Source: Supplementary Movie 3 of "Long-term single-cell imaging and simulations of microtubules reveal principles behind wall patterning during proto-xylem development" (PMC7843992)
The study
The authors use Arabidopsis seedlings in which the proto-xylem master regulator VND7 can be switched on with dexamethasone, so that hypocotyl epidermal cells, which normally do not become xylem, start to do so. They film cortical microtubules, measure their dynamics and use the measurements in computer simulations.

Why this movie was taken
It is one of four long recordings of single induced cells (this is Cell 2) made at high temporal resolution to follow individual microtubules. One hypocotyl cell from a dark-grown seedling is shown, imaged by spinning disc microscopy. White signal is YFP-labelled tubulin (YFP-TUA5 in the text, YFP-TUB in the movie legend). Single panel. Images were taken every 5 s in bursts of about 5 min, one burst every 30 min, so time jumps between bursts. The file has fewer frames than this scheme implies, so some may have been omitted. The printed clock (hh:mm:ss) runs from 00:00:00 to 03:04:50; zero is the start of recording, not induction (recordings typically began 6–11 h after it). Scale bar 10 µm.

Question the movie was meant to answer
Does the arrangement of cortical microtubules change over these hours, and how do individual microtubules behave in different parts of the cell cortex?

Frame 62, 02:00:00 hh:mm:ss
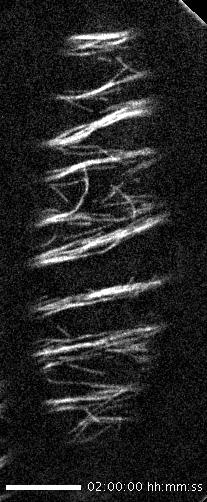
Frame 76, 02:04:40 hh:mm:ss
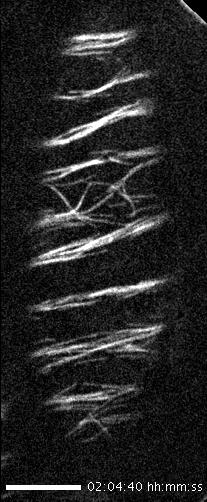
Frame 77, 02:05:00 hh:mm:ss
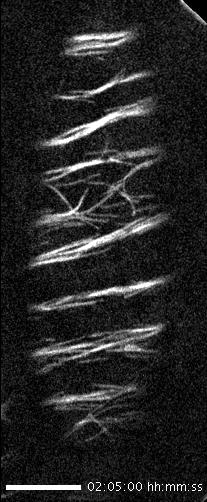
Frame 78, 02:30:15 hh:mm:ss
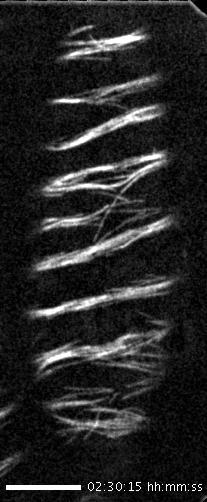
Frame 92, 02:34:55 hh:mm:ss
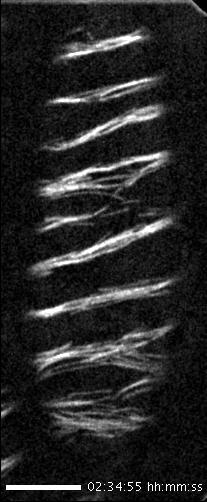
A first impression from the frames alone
An established lower band is lost while a former tangle about 3 µm below it becomes the surviving band. Seen: from 02:00 to 02:35 a separate transverse band lies above a small crossing tangle near the lower end. By 02:30 the tangle is a dense splayed bundle. By 03:00 that bundle is a definite band, and the band above it can no longer be followed across the face, leaving a gap of roughly 10 µm where 5-7 µm is usual. Bands higher up barely move, so a shift of the cell does not explain it. Inference: this resembles the sinuous band, which also lay about 3 µm from a neighbour at 01:30 and later lost its independence, and the two bundles below mid-cell that merged between 01:05 and 01:30. Closely spaced bands may compete for polymer or bundling factors until one survives. By order and spacing, the lost band may descend from the bright pair at 00:00, so early prominence may not secure survival. The notes describe only fanning strands here.

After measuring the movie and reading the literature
One of two close microtubule bands breaks up
In one plant cell being turned into water-conducting tissue, a microtubule band about 3 µm from a neighbouring bundle broke near its middle and was no longer a continuous band half an hour later; where its pieces went was not seen, and the authors already report that close bands sometimes merge.

What could not be tested comes first: the decisive step falls in 25 unfilmed minutes, there is no z-stack, and no filament was followed from the lost band into a neighbour. The account rests on one event in one cell.

As this cell switches toward proto-xylem its microtubules gather into transverse bands. The first reader said that a band near the lower end vanishes while a tangle 3 µm below becomes the surviving band. Loss of the band as a continuous structure is confirmed. With bursts registered on the upper bands, references stay within about 0.4 µm at mid-face. At 02:00 the band is continuous, 2.9 µm above the tangle. Its weakest point, relative to an upper band, is 0.29-0.65 at 02:00-02:05, 0.04-0.23 in 15 of 15 frames at 02:30 and at most 0.10 in 15 of 15 at 03:00; the upper band's own minimum never falls below 0.46. At 03:00 the mid-face gap is 10-11.5 µm.

Two details are corrected. The band is already broken at 02:30, with its right half inclined toward a fan below the next band up. The gap is not empty: faint signal crosses the break, and an oblique strand links lower bundle and upper fan at 03:00.

I favour redistribution of the remnants to both neighbours, but only at about 45%. The lower bundle rose at left before the band was lost there, so that rise is not its polymer, and the right half was faint. The face in view also widened 29%, so some of the lower bundle's gain may be optical. Focus does not readily explain the loss itself, since the gap and surrounding bands are sharp.

Elsewhere, 3 of 4 close pairs that I tracked merged: two in Movie 1, one in Movie 5. The fourth, in Movie 4, spaced 2.5-3.2 µm, joined on one side and then separated. None broke as this one did. Spacing alone therefore does not settle the outcome, and competition, zippering and a membrane prepattern remain undistinguished. Descent from the bright pair at 00:00 is not established.

The source paper, the nearest known result, reports that bands shift and sometimes merge, and marks examples in Fig. 1a,b. Supplementary Fig. 5a shows this cell's loss, and 6a and 7a the Movie 4 and 5 pairs, without comment on the events. Simulations treat competition between bands in silico. What may be new is only the route by which this one band was lost. I score it as a further case of a reported phenomenon.

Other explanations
1. Independent depolymerisation of T and separate growth of L, which includes the competition reading (about 25%). For: L rises at left before T is lost there; the right half is faint. Against: inclined and oblique remnants. Not excluded in the unseen 25 min; polymer or bundling-factor competition has no direct test here.
2. Focus or tilt alone as the cause of T's loss (about 12%; perhaps 40% as a contributor to L's brightening). For: visible face 29% wider by 03:00, lowest-row signal extent 37, 79, 116 px in bursts 5-7. Against: T lies between in-focus bands, single thin microtubules are resolved in the gap, lower-region sharpness is highest in burst 7 (0.614 against 0.542 and 0.526), and the break is present at 02:30. There is no z-stack, so this cannot be closed.
3. Whole band slid into L (about 10%). Against: T and L coexist at 02:30 and the right half inclines upward.
4. Bleaching or display scaling: unlikely, as values are ratios to upper bands and saturated pixels are 0.3-0.6%.

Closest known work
PMC7843992 (source, opened): nearest. Same system, same class of event (close bands merging). Left over: this event's mid-face break and possible sharing between two neighbours, and the Movie 4 pair's partial joining and separation, both visible in its supplementary figures but not described in the passages read.
PMC11811878 (opened, keyword passages): simulations in which global nucleation competition concentrates density in one or few bands. In silico, no in vivo band loss in those passages.
PMC10901209 (opened, keyword passages): ROP cluster competition versus coexistence; a theoretical parallel only.
Other hits were seen as titles and openings only.

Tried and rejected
Lineage from the 00:00 bright pair: ambiguous. Nearest-neighbour distance as sufficient for loss: 1 of 4 other pairs speaks against it; the range of distances is too narrow, and the pairs too few, to test prediction. Same break mode in Movie 1: looked for in both merging pairs; the first converges whole, the second meets as a V at left while its lower right arm fragments and re-forms, which is not this pattern. Defocus alone: disfavoured, not excluded. L's brightening as pure polymer gain: not accepted. The claimed 01:05-01:30 merger (333 and 360 at 01:00, strands about 335-360 at 01:30) is plausible but untracked; the sinuous band was not analysed. Following filaments from T into L cannot be done across the 25 min break.

